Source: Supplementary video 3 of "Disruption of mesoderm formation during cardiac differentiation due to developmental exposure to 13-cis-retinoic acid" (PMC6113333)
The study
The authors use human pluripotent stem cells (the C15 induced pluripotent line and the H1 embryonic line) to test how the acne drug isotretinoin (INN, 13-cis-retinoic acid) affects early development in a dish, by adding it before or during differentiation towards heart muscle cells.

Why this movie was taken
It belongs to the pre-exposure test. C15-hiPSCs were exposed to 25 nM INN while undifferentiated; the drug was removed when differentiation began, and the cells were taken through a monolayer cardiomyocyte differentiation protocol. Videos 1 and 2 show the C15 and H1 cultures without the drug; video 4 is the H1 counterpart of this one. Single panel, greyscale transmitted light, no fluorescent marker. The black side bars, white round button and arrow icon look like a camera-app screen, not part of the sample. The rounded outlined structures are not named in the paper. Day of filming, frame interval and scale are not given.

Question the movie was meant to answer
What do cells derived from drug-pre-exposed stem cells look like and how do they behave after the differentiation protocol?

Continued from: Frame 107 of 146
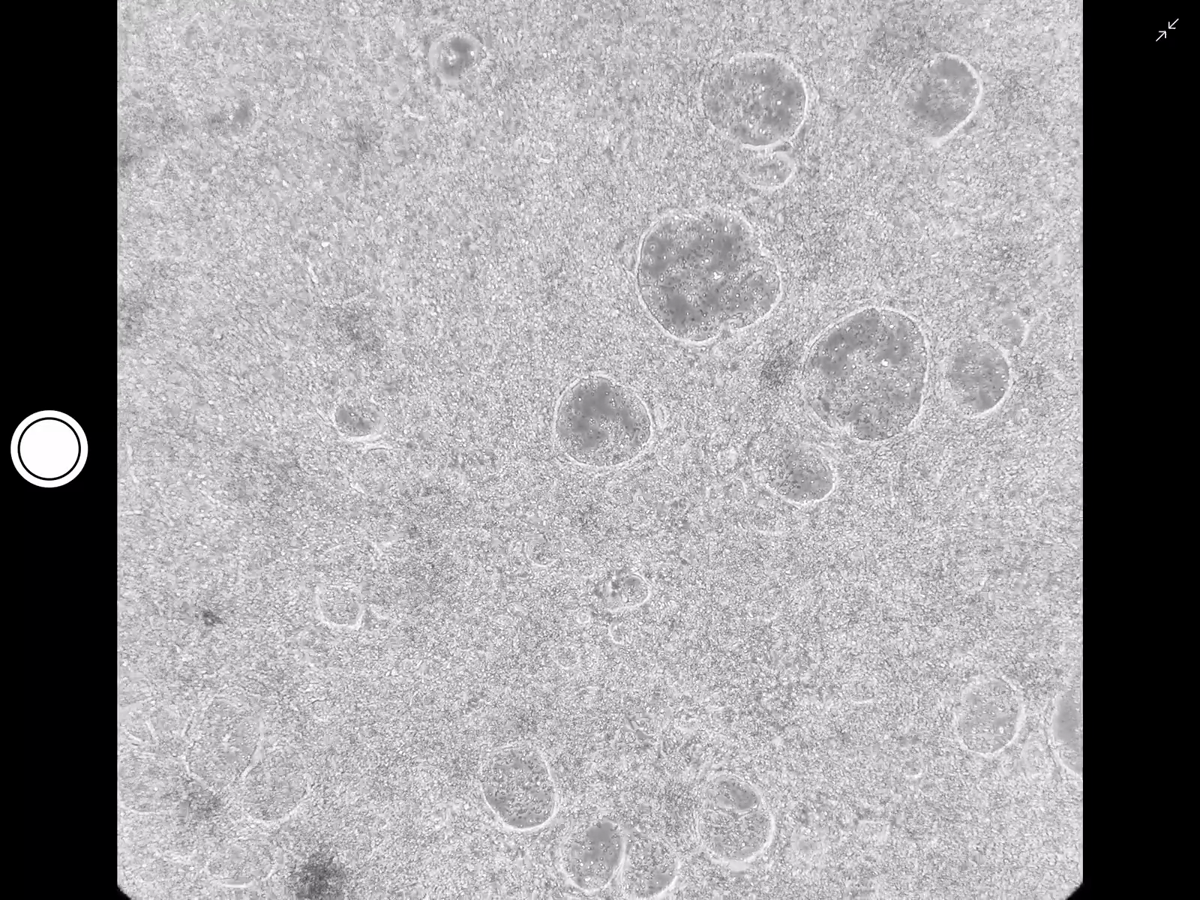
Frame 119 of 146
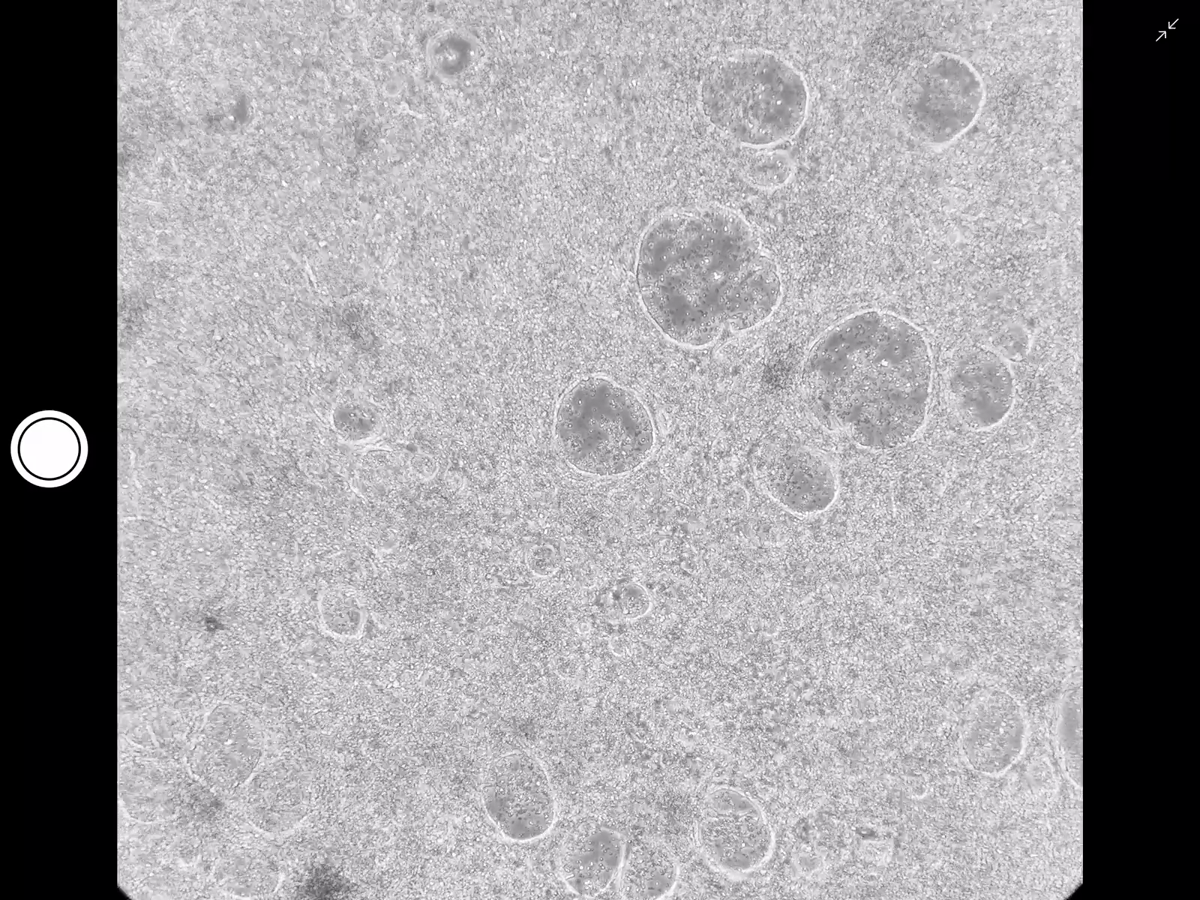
The tissue finishes its return and starts a sixth outward stroke, again about twenty frames after the last, so the beat stays regular without visible fading. The far end stops, turns first and leaves the large lobed compartment with gathering speed; the middle follows. Compartments beyond the lobed one turn about three frames later, so over the interval they have edged slightly the opposite way and the lobed compartment lengthens a little. The large round, middle round and small neighbouring compartments also lengthen, mostly at their far walls.

Lengthening along one axis over granules that do not move is real stretching of the tissue, not a change of focus or a tilt. Coupled cardiomyocytes toward the far end could be pulling these compliant structures, which the speed of this stroke favours, or relaxing after a squeeze; the active stroke is still not proven.

A few small outlines sharpen or fade, so the sheet may also change height slightly.

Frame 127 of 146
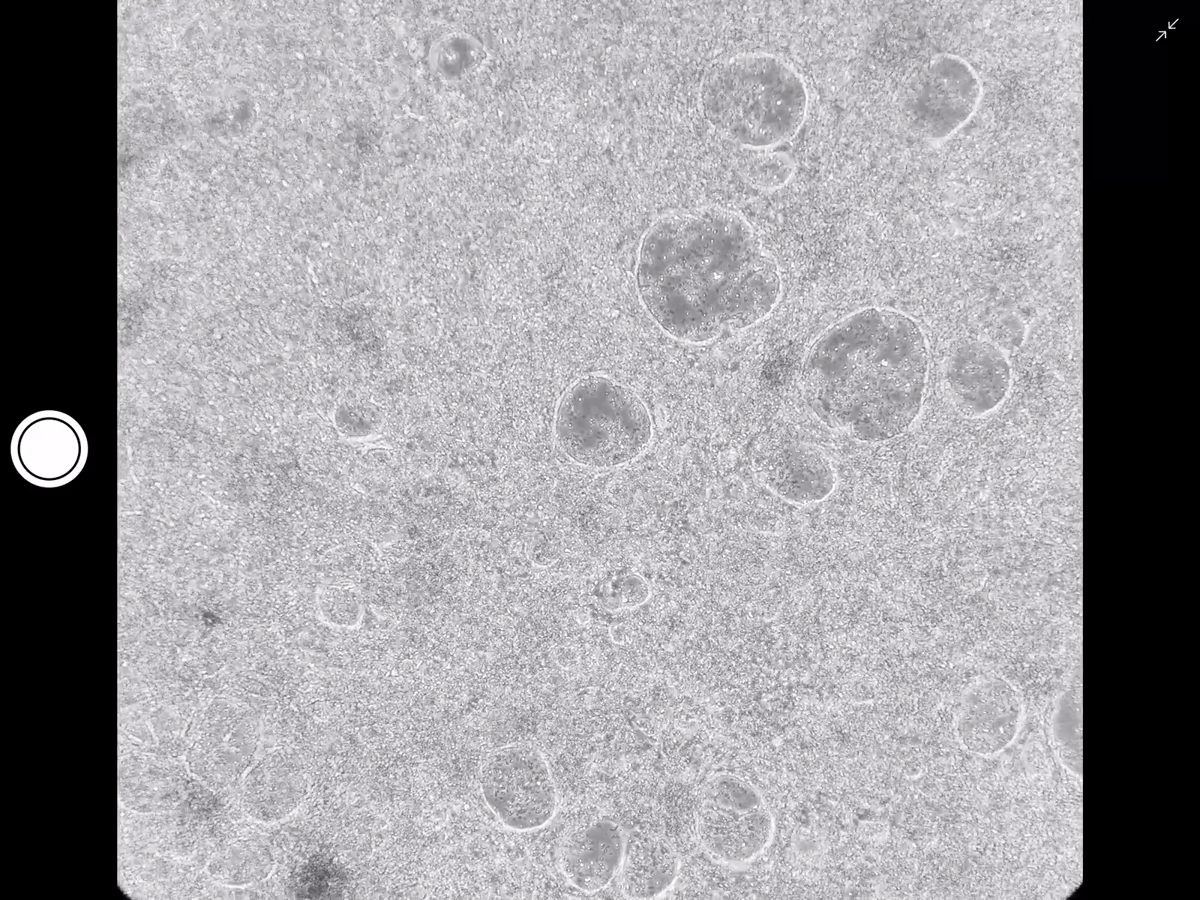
The tissue begins another return, again about twenty frames after the last, so whatever paces it shows no sign of tiring. The outward stroke ends at the far end within the first frame or two, and the middle and far end then move back toward the large lobed compartment with gathering speed. Tissue beyond it is still moving out at first and turns two or three frames later, so the lobed compartment briefly shortens at both ends. The large round, middle round, small neighbouring and far-end compartments shorten too.

This return also starts slowly, but even once under way it stays slower than the outward strokes, which cover the same distance in fewer frames. That asymmetry fits quick cardiac shortening outward and slower relaxation back, though elastic recoil is not excluded.

Inside one far-end compartment a smaller outline becomes clearer as the near wall draws back from it. The outline itself hardly moves, so it is probably a fixed feature beneath the sheet that the sliding wall uncovers.

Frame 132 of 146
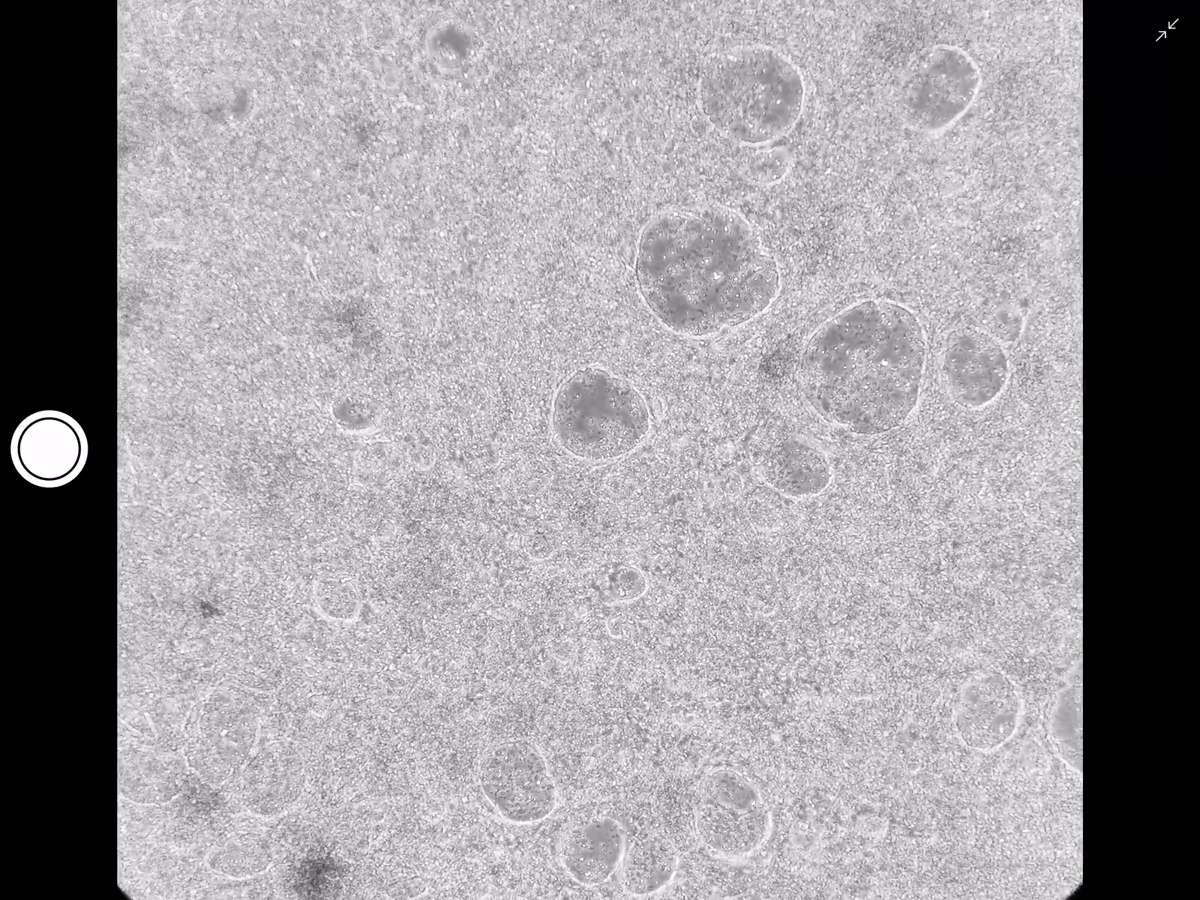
The tissue continues its return stroke, which has now swept past the large lobed compartment. Compartments beyond it, which had been finishing the outward stroke, have turned and move the same way as the middle, on the far flank even faster. The far end, which led, slows toward its stop and travels no more than the middle. What was a squeeze has become a shared shift. The lobed compartment still shortens as its far wall advances, while the large round and middle round ones keep their length; walls stay intact.

The first two returns ended in the same order. Coupled cardiomyocytes relaxing or shortening in sequence would explain it, as would tension passing slowly through compliant tissue. The shared shift is not dish or camera movement, since the granules seen inside the compartments keep their places while the sheet slides over them.

Two-sided closing on the lobed compartment thus occupies only the part of the cycle when one region has turned and the other has not.

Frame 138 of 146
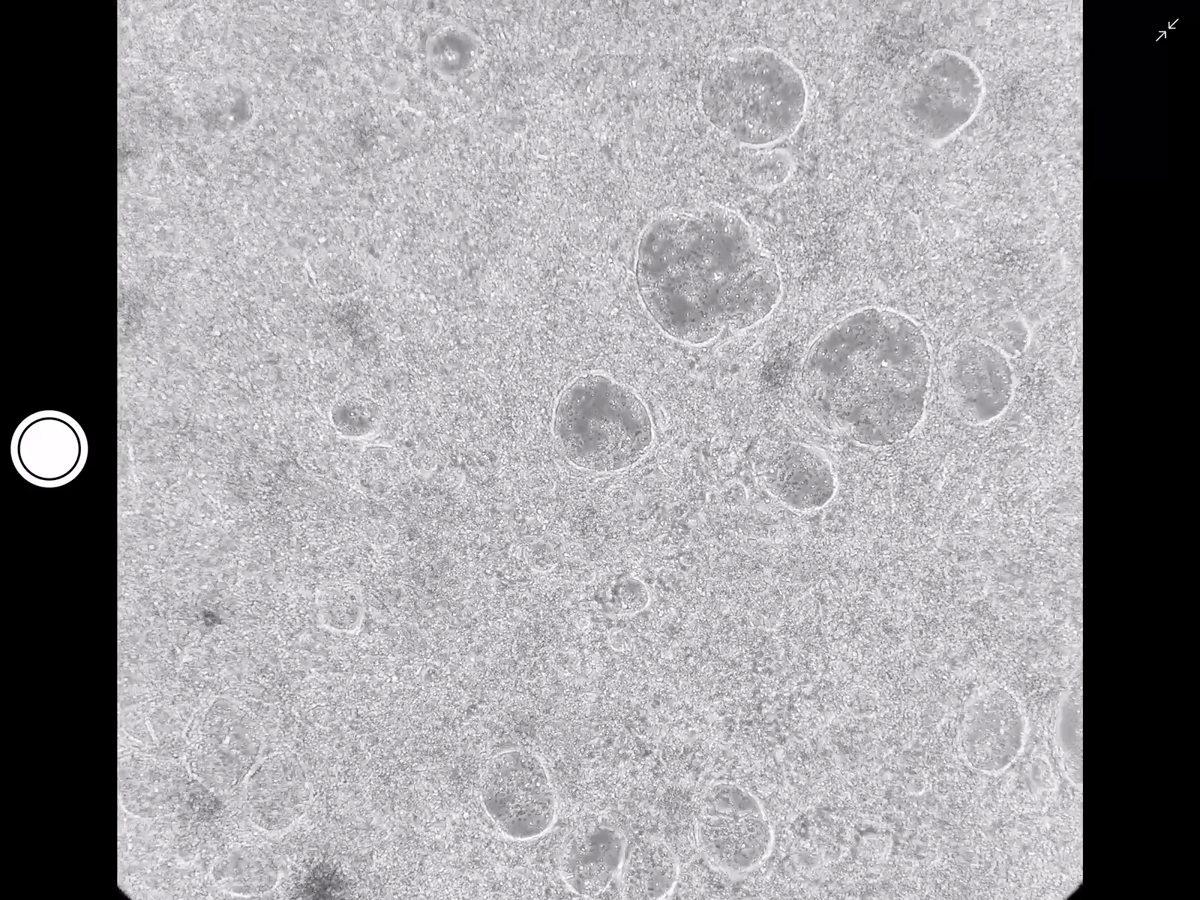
The tissue starts its seventh outward stroke, about twenty frames after the sixth, so the rhythm holds to near the end of the movie. The sheet lingers near the returned position for the first few frames, the far end turning first, and the middle and far end then leave the large lobed compartment with gathering speed. The lobed, large round, middle round, small neighbouring and far-end compartments lengthen mainly because their far walls advance. Coupled cardiomyocytes shortening toward the far end would pull them like this; fast elastic recoil remains possible.

Compartments beyond the lobed one first complete the return, then turn and follow, so they gain little overall but in the same direction as the rest. This graded pull comes from delay along the sheet rather than from firmer anchorage at that end, because the same region travels a long way during the other part of the cycle. The flank beside the large round compartment shifts slightly outward, and a notch begins to show in the lobed compartment's far wall as it is drawn out.

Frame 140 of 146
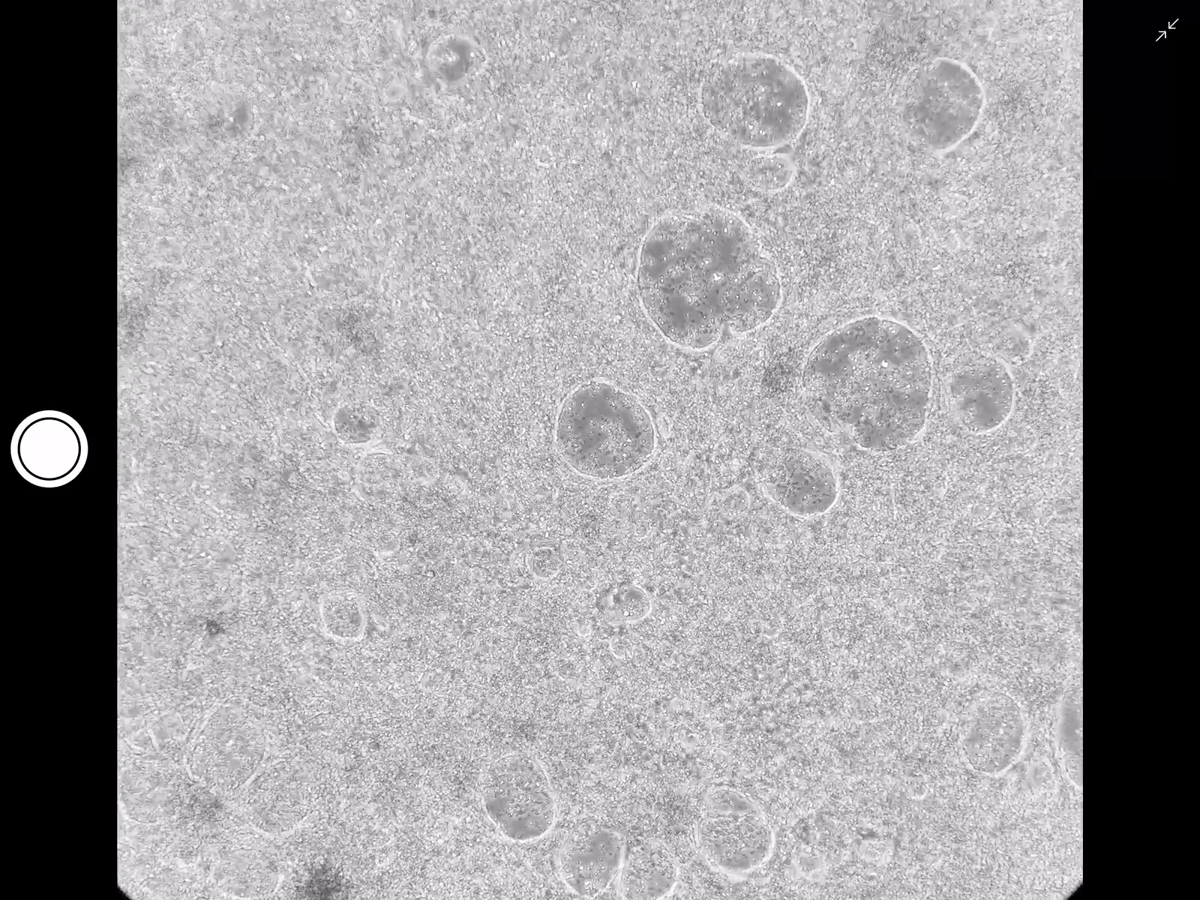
The stretching stroke is handing over along the sheet, with the far end slowing while tissue nearer the large lobed compartment catches up. The middle still leads, moving steadily, so it now probably stretches away from the lobed region and presses toward the far end, as it did in the first stretch. Compartments beyond the lobed one join mostly in the last step. The large round compartment shortens a little because its near wall catches up with its far wall, reversing the usual stretch.

The previous return stroke ended in the same order: far end slowing, region beyond the lobed compartment joining last. A repeated lag suits coupled cardiomyocytes activating in sequence, or tension spreading through compliant, unevenly anchored tissue, and argues against purely rigid rocking. No electrical or calcium wave is visible, so which cells start it stays unknown.

A small ring in the middle sharpens while far-end outlines fade, so height or focus still changes too.

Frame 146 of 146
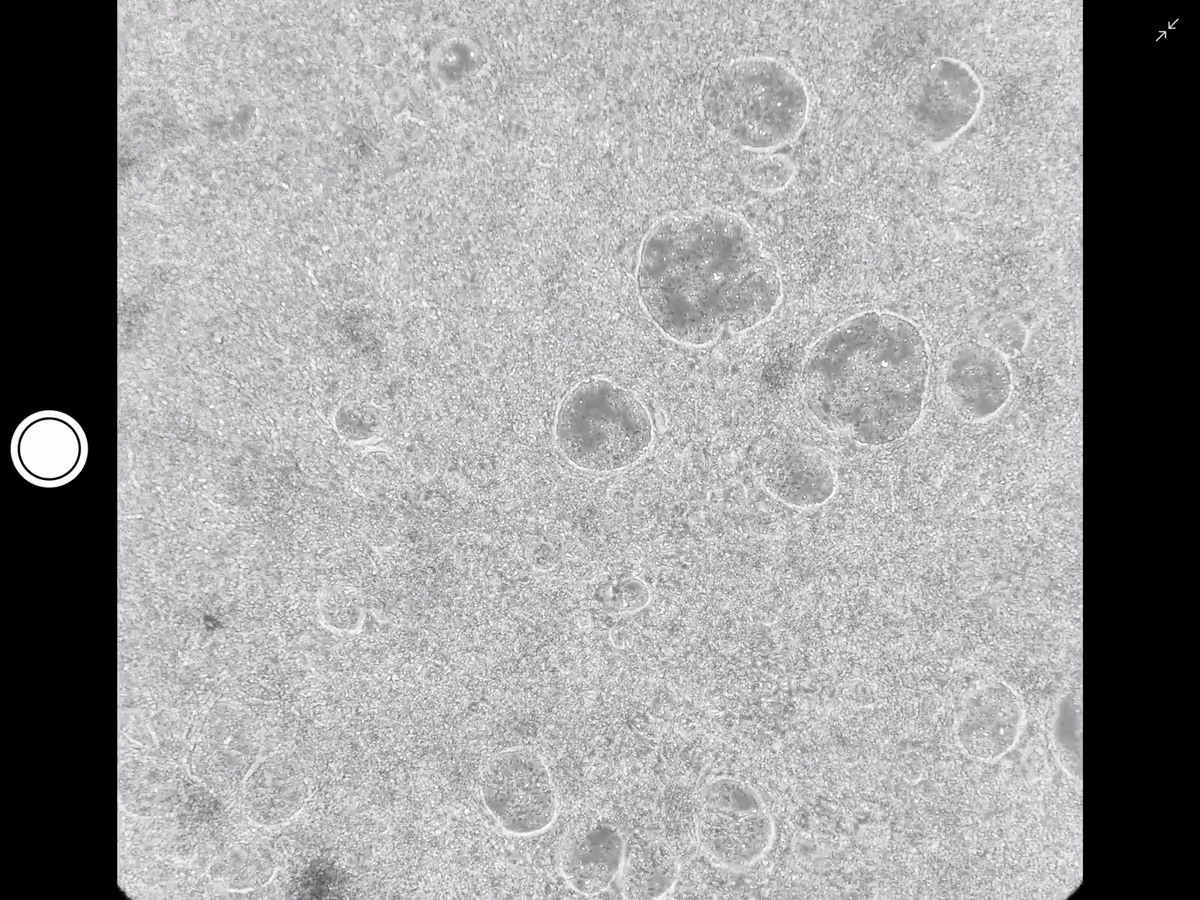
The tissue starts another return, again about twenty frames after the last, so the rhythm lasts to the end of the movie. The far end turns first, lingering briefly, and with the middle heads back toward the large lobed compartment with gathering speed. Compartments beyond it are still finishing the outward stroke and turn two or three frames later, so they edge in and the lobed compartment shortens at both ends, as at the start of the earlier returns. This two-sided closing is the signature of a beat reaching one region before the other, rather than of cells pulling toward the lobed compartment.

The far-end region on the large round compartment's side leads and travels furthest, moving slightly inward. Inside one far-end compartment the near wall again draws back from a smaller outline that hardly moves.

The granules beneath the sheet have stayed fixed from first frame to last, so the movement belongs to the tissue. Coupled, paced cardiomyocytes remain the likeliest driver, suggesting that isotretinoin pre-exposure did not prevent beating. The active stroke, though probably the faster outward one, the cardiac yield and the cells' identity remain unproven; judging a drug effect needs the untreated culture.

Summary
The culture is a confluent sheet descended from drug-exposed C15 stem cells, with intact rounded compartments throughout. The whole sheet slides to and fro along one main axis, while granules seen inside the compartments never move. In cardiac monolayers, pacemaking cells trigger calcium release, sarcomeres shorten, and gap junctions and adhesions spread the beat. That is the likeliest driver here, although no calcium, sarcomeres or cell identity is visible.

The far end moves toward the large lobed compartment from frame 1, reverses near frame 11, and turns back near frame 20. It repeats about every twenty frames: outward strokes begin there near frames 11, 31, 51, 71, 91, 111 and 131, returns near 20, 40, 60, 80, 100, 120 and 140. The rhythm does not visibly tire. Each outward stroke lasts about eight frames and reaches nearly twice the speed of the return, which lasts about twelve. Tissue beyond the lobed compartment travels about as far as the rest but turns two to three frames later, so the sheet is squeezed and stretched between them. Isolated stem-cell-derived cardiomyocytes usually shorten faster than they relax (PMC3984432), so the outward stroke is probably the active one. Real times are unknown without a frame interval.

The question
The movie answers this partly. The drug-pre-exposed cells end as a dense, continuous sheet with many rounded compartments (frame 1). It moves rhythmically as a connected tissue: the round compartment near the middle is shorter at frames 26, 68 and 146 and longer at frames 38, 78 and 119. Because the granules stay fixed while the walls slide over them (compare frames 1 and 12), rocking of the dish or camera is excluded.

Pre-exposure therefore probably did not abolish beating. The untreated C15 and H1 companion movies also move rhythmically and also contain rounded compartments, so neither feature is specific to the drug. One field per condition cannot show a difference in rate, yield or form; that needs replicates and cardiac markers such as troponin T.

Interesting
1. The compartments look like windows. Their rims slide over granules that stay put, covering and uncovering them each cycle (frames 1, 12, 32 and 52). I am confident that the granules lie on something fixed, probably the dish floor. Openings or cell-poor areas fit best; blisters with a clear, thin roof remain possible. Confocal sections with ZO-1, E-cadherin and troponin T would tell whether cells cover them.

2. Every stroke passes along the sheet in the same order, from the far-end corner on the large round compartment's side to the region beyond the lobed compartment on the opposite flank, over about three frames (frames 30, 132 and 140). The lag is certain, its cause is not: activation may spread sequentially, or tension may pass slowly through soft tissue. In other stem-cell-derived sheets, the order of contraction need not follow the order of electrical excitation (PMC7511828). Voltage or calcium imaging alongside motion tracking, with and without blebbistatin, would separate the two.

3. A smaller outline inside one far-end compartment is clearer at frames 68 and 146 and less exposed at frame 119, yet it hardly moves while the walls slide. It is probably a fixed structure beneath the sheet, uncovered in each return. Some outlines also sharpen and fade slightly, so a small height change is possible. Volumetric imaging with beads fixed to the dish would test both.

